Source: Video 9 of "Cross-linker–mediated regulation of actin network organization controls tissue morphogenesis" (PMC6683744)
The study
The authors film living Drosophila embryos during cellularization and gastrulation, and alter myosin-II activity or remove proteins that may organise actin filaments, to test what these do to the actomyosin network and to tissue shape.

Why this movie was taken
It compares three genotypes around the time of ventral furrow formation. Top: control. Middle: bnk-/-, lacking the bottleneck gene. Bottom: bnk-/- with Fimbrin, an actin cross-linker, also knocked down (nanobody-driven degradation of YFP-tagged Fimbrin). All are confocal cross sections. Grayscale is Sqh::mCherry, the tagged myosin-II regulatory light chain; there is no separate membrane or nuclear marker. Scale bars 20 µm; the middle panel is more magnified. Each panel prints its own clock in minutes, from about -8 (control), 0 (bnk-/-) and -7 (double) to about 14, 21 and 20. Time 0 is a myosin-II-based reference (supplied caption cut off). Panels seem to be dimmed when outside their recorded period (inferred).

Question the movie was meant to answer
How do myosin-II distribution and tissue shape change over time in each genotype, and do the three differ?

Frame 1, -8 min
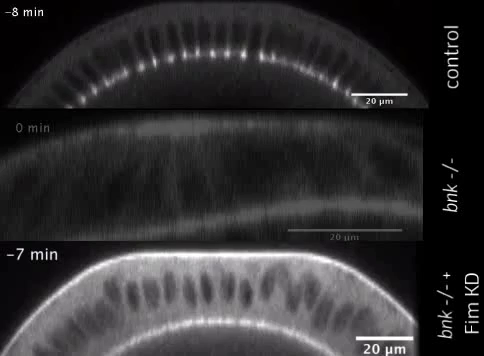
Each embryo is finishing cellularization, when membrane furrows grow inward between the nuclei of a syncytium to enclose them as one epithelial sheet. Myosin-II and actin gather at the furrow tips, first as a linked network and then as rings that constrict and narrow each cell's base. In earlier work, Bottleneck restrained that constriction, and without it the rings closed too soon. Fimbrin bundles actin, so removing it as well asks whether cross-linking determines how basal contractility behaves. Next, ventral mesoderm cells normally lose basal myosin, build it apically, constrict and fold inward.

In the control, myosin-II is concentrated at the basal ends of the cells in regularly spaced spots, probably ring edges cut in cross section, about 18 µm below the surface. The apical side shows no enrichment, so folding has not begun. In the double-deficient embryo, basal myosin forms a more continuous band, about 24 µm deep, beneath less evenly aligned nuclei, which appear as dark ovals that exclude the probe. Its outer rim is bright well beyond the ventral region, so it may include envelope autofluorescence and does not show mesodermal activation. The bnk-/- panel is dimmed, awaiting its 0 min start, so it cannot yet be compared.

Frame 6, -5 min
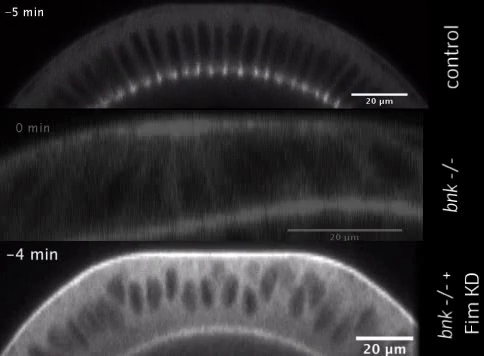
The control embryo is still lengthening its cells: the furrow tips carry basal myosin-II about 6 µm deeper, from roughly 18 to 23 µm in 3 min. This speed fits the fast late phase of cellularization, when, from other work, membrane delivery extends the lateral walls. Myosin stays in discrete, regularly spaced spots that already lose about a third of their signal above cytoplasm, so the front advances evenly and neighbouring rings remain distinct while basal myosin begins to fall; greater depth may add to the dimming. No apical myosin enrichment or flattening toward a furrow is visible.

In the double-deficient embryo, the basal front moves only about 2–3 µm deeper, to about 26 µm. Its myosin band fades clearly while cytoplasmic signal near the surface stays similar, which argues against bleaching alone; myosin is probably leaving the basal cortex. The nuclei sit at more uneven depths, suggesting that they are poorly held in register, although movement through the optical section could contribute. The outer rim is essentially unchanged, so apical activation is still not evident. The bnk-/- panel remains on hold.

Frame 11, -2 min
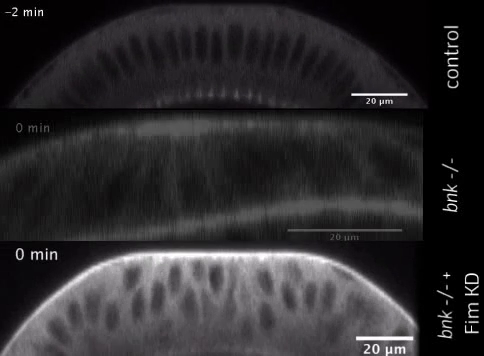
The double-deficient embryo is probably starting mesodermal activation: at its 0 min, small myosin-II clumps appear just under the ventral surface, inside the outer rim. From other work, mesoderm cells recruit myosin apically through Fog and Rho signalling. These clumps are local and new, so the constant rim autofluorescence does not explain them. Meanwhile the basal band fades to a trace and descends from about 27 to roughly 34 µm, so the basal front still advances without Bottleneck and with Fimbrin depleted. Nuclei now lie in two or more tiers, some close to the surface and others much deeper, which probably reflects poorly organised or uneven cells. No indentation is visible.

The control embryo's furrow tips reach about 32 µm, some 8–9 µm deeper, and their basal myosin spots dim sharply but stay separate and evenly spaced. Its nuclei remain aligned and no apical myosin is detectable, so basal loss begins before apical build-up here. The bnk-/- panel is still on hold.

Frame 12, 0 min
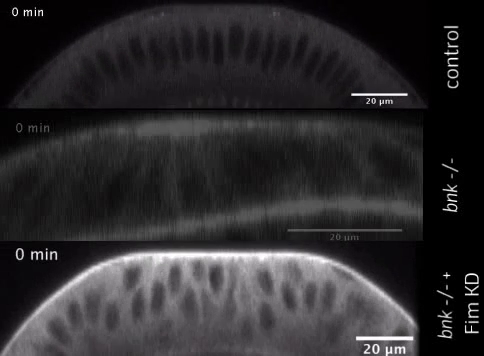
The control mesoderm is now starting to switch its myosin-II from the basal to the apical side. The first faint apical clusters appear just beneath the ventral surface, about 40 µm apart on either side of the midline, where none was detectable 2 min ago. They are sparse, so only a few cells have visibly accumulated myosin, probably an early response to Fog and Rho signalling. Meanwhile the furrow tips descend only slightly, from about 32 to 34 µm, close to the panel's lower limit, and their myosin spots are almost gone. Cytoplasmic signal looks similar, so basal myosin is probably disassembling rather than just bleaching, although loss of the lowest spots from view could contribute.

The nuclei remain aligned and the surface shows no indentation, so this myosin has not yet visibly reshaped the cells. The bnk-/- and double-deficient panels repeat their 0 min images and add no new evidence.

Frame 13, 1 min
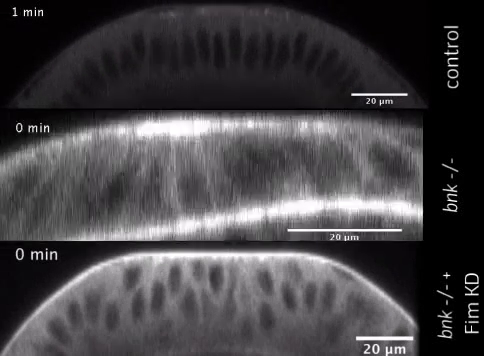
Without Bottleneck, the epithelium holds a strong basal myosin-II network while myosin also lies apically. The bnk-/- recording is now shown at full brightness, so its brightening is not recruitment. Basal myosin forms a nearly continuous, sloping band, only about 14 µm below the surface on one flank but about 20 µm beneath the apical patch, whereas the control furrow tips had reached about 34 µm. Furrow ingression has therefore probably lagged, consistent with rings that constricted too early, and has gone further under the mesoderm than beside it. Apical signal is strongest in a patch about 13 µm wide; some may be envelope autofluorescence, but its local thickening suggests uneven mesodermal activation. Brightness cannot be compared between panels.

In the control, apical myosin is spreading through the mesoderm: faint clusters now dot the region between the first two, spanning about 45 µm. The last basal spots have gone, through disassembly or descent out of view. Nuclei stay aligned and no furrow is visible, so recruitment precedes folding. The double-deficient panel remains held at 0 min.

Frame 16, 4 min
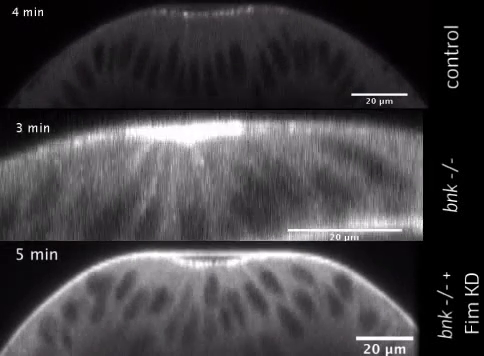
The mesoderm is now converting apical myosin-II into cell-shape change. In the control, discrete apical clusters brighten across about 35 µm and the surface dips by 2–3 µm. Nuclei beneath the midline sit deeper and fan out, as expected if constricting apices push cytoplasm and nuclei basally.

The double-deficient embryo also bends inward: apical clumps thicken by 3 min, and by 5 min a shallow pit about 22 µm wide separates from the outer rim. This gap supports an envelope contribution to that rim and places the contractile myosin on the cell surface. Neighbouring nuclei tilt toward the pit, though they remain uneven in depth.

In bnk-/-, neighbouring apical clumps merge into a patch about 20 µm wide that bulges inward, and strands converge on it, probably showing cells drawn toward it; no clear pit has opened. The basal front is still ingressing: beneath the patch its myosin passes below the field, about 22 µm deep, by 1–2 min, so its later fate there cannot be followed. Beside the patch the band sinks from about 19 to 21 µm and fades, while on the far flank it is still strong at about 16 µm at 3 min. Retained basal myosin is therefore visible mainly in the neighbouring cells.

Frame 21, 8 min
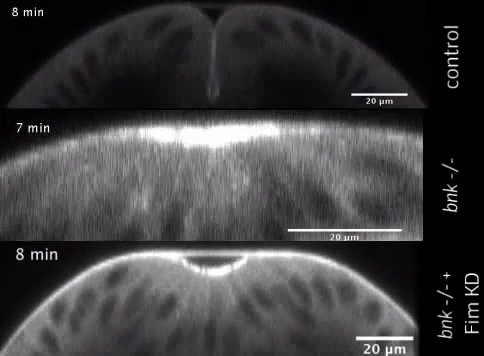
The control mesoderm is now going from slow apical constriction to rapid invagination. Its myosin-lined pit deepens to about 4–5 µm at 5 min and 10 µm at 7 min, then becomes a closed slit reaching about 32 µm by 8 min. In other work, loss of basal myosin was needed for the cell shortening that accompanies deep folding (PMC6276876). Neighbouring nuclei tilt toward the midline as flanking cells are drawn in. The weaker slit signal may reflect depth as well as myosin loss.

The double-deficient embryo doubles its pit depth, to about 7 µm, but the pit stays about 23 µm wide and open. Its apical myosin thickens and midline nuclei move deeper, so constriction is displacing cell contents without rapid internalization yet.

The bnk-/- patch instead widens from about 20 to 25 µm without a clear pit, so apical myosin accumulation alone is not folding the tissue, perhaps because its cells were deformed by early basal closure. On the flank, the remaining basal band sinks from about 17 to 18–19 µm and fades, leaving only a faint trace at the lower edge of the field by 7 min; both descent out of view and myosin loss contribute.

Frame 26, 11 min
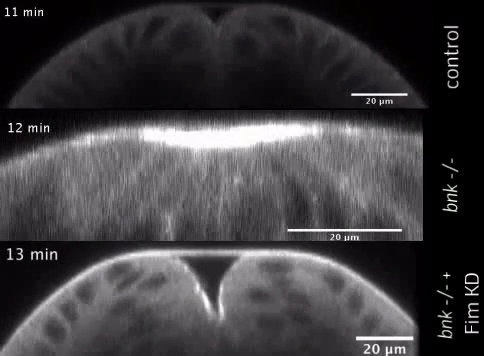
With Fimbrin depleted as well, the bnk-/- mesoderm now moves into deep invagination. Its open bowl sharpens into a V about 12 µm deep by 10 min, then a furrow reaching about 24 µm by 13 min, narrowing to a slit below. Myosin-II thins from a thick apical plaque at the pit floor to lines along both walls, as the constricted apices are carried inward and flanking cells form rounded shoulders. This is slower than the control, which went from 10 to 32 µm in about 1.5 min.

The bnk-/- patch instead spreads from about 25 to 31 µm wide and sags by no more than about 1 µm. Apical recruitment is therefore probably not what is missing, although the patch is too bright in display to give amounts; Fimbrin-dependent cross-linking may help make these cells resist folding, perhaps by promoting early basal closure. These are single embryos.

In the control, the slit's myosin fades, consistent with internalized mesoderm losing apical myosin, although depth may also hide signal. The opening above it nearly closes, to about 2–4 µm at 10 min, then widens again to a notch about 9 µm across and 7 µm deep at 11 min. The lips are thus not yet sealed; they may relax as apical tension falls, or the section may catch a different part of the furrow.

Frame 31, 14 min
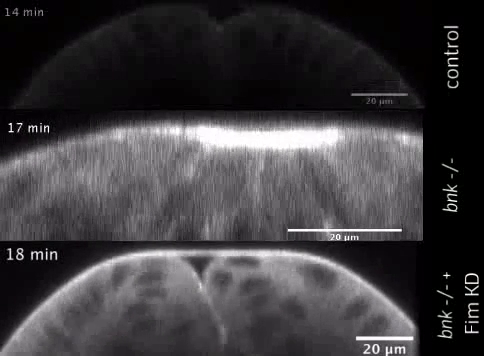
With Fimbrin also depleted, the mesoderm completes its inward fold and the furrow closes above it. Between 13 and 18 min, the flanking shoulders come together so that the opening shrinks from about 26 to 12 µm. The V becomes a shallow notch above a thin, slightly curved line where the two walls meet, reaching about 31 µm. Most of this closure occurs by 15 min. Wall myosin weakens, as in the control slit, probably as internalized cells lose apical myosin, although depth may contribute. Nuclei beside the furrow lie at uneven depths, so internalization did not require an orderly epithelium.

The bnk-/- patch stops spreading and narrows from about 31 to 25 µm, mainly from one edge, while drifting sideways. Faint lines fan basally from it, probably boundaries of apically narrowed cells. Its cells may therefore be contracting, although edge loss of myosin or rolling of the embryo could also narrow the patch. The surface still does not fold, which is easier to explain by a mechanical block than by failed activation.

The control notch opens further, from about 9 to 14 µm wide, and deepens by about 1 µm by 13 min, then changes little. The lips are spreading apart after internalization rather than sealing, unless the section has moved along the furrow. The dimming at 14 min is not myosin loss.

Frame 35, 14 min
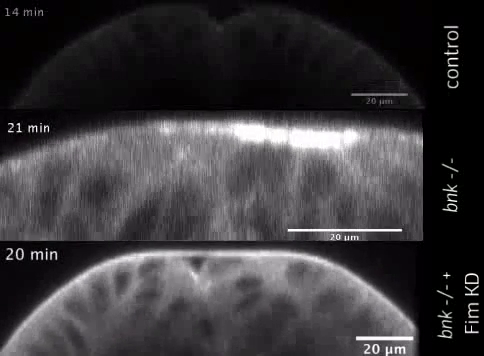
The bnk-/- mesoderm keeps its apical myosin-II but still fails to fold: between 17 and 21 min its patch narrows from about 25 to 22 µm, thins along one side, and is interrupted by one narrow gap at 19 min and several at 21 min, leaving blocks roughly 3–9 µm wide. The gaps are under 1 µm and appear only in the last two time points, so this is tentative. One lies above a faint basal-running line, probably a cell boundary, so myosin may be retracting into separate cells, or continuity between cells may be weakening. The patch keeps drifting sideways, and dark, probably nuclear, regions lie close beneath it, unlike the deeply displaced control nuclei. Myosin loss at the edge could also explain the narrowing.

The double-deficient embryo nearly seals its furrow: the opening halves from about 12 to 6 µm by 20 min, leaving a short myosin-lined Y. The deep wall line fades to a barely visible trace, probably through myosin loss, but the neighbouring nuclei also change, so tissue movement through the section could contribute.

The control stays held. In these single embryos, Fimbrin depletion restores folding, though more slowly than in control.

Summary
The early embryo encloses its nuclei into an epithelium using basal myosin-II, then the ventral mesoderm builds apical myosin to constrict and fold inward. In the control, furrow tips carried evenly spaced basal myosin from about 18 µm deep at -8 min to 32 µm at -2 min as it faded. Sparse apical clusters appeared at 0 min, the surface dipped by 4 min, and a slit reached about 32 µm at 8 min. Its opening nearly closed at 10 min, then widened to a notch about 14 µm across by 13 min.

Without Bottleneck, a basal band at 0 min lay about 14 µm deep on the flank and 20 µm beneath the apical patch, while myosin was also apical. The band left the field under the patch by 1–2 min and faded on the flank by about 7 min. The apical patch grew to about 31 µm wide by 12 min, then narrowed and showed thin gaps by 21 min, without folding.

With Fimbrin also depleted, basal myosin faded by 0 min as the front descended to about 34 µm. A pit opened at 5 min, a V-shaped furrow reached about 24 µm at 13 min, and its opening was nearly sealed at 20 min.

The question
The three differ, and the movie answers partly. The control switches myosin from basal to apical and folds fast (-2, 4 and 8 min). The bnk-/- mesoderm accumulates abundant apical myosin yet stays nearly flat (3, 12 and 21 min), so recruitment alone does not fold it. The double-deficient mesoderm folds (5, 13 and 20 min): it starts bending at about the same time as the control but deepens more slowly.

This fits Fimbrin-dependent cross-linking contributing to the bnk-/- defect. The mechanism is not shown: there is one embryo per genotype, no Fimbrin-only knockdown, no membrane marker and no bnk-/- record before 0 min. Its shallower field also hides deep cell behaviour, and brightness cannot be compared between panels.

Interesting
1. In bnk-/-, basal and apical myosin coexist at 0 min, whereas in the other two embryos basal myosin is nearly gone when apical clusters appear. Retained basal tension could oppose folding; in otherwise normal embryos, holding basal myosin high by optogenetics blocked invagination despite normal apical accumulation (PMC6276876). Confidence is low to moderate, since after 1–2 min the band is visible only beside the patch and it later fades without rescue. Imaging deeper, and cutting or optogenetically inhibiting the basal network in bnk-/-, would test this.

2. Double-deficient nuclei occupy several tiers by 0 min, yet the tissue folds. Folding may tolerate poor nuclear and cellular order. The uneven depths are clear, but their cause is not. The study's double-deficient cellularization movie shows a few enlarged basal openings among many small ones, so some cells may be misshapen or multinucleate; a membrane marker with three-dimensional imaging would separate these from oblique sectioning. A Fimbrin-only knockdown followed through folding would show which loss causes it.

3. The bnk-/- patch drifts sideways, narrows and shows gaps between 12 and 21 min. Contractile cells may be losing mechanical connection with their neighbours. Confidence is low, because the gaps are thin and late, and embryo rolling or local myosin loss could look similar. Imaging E-cadherin with myosin from the surface, plus laser cuts across the gaps, would separate these.

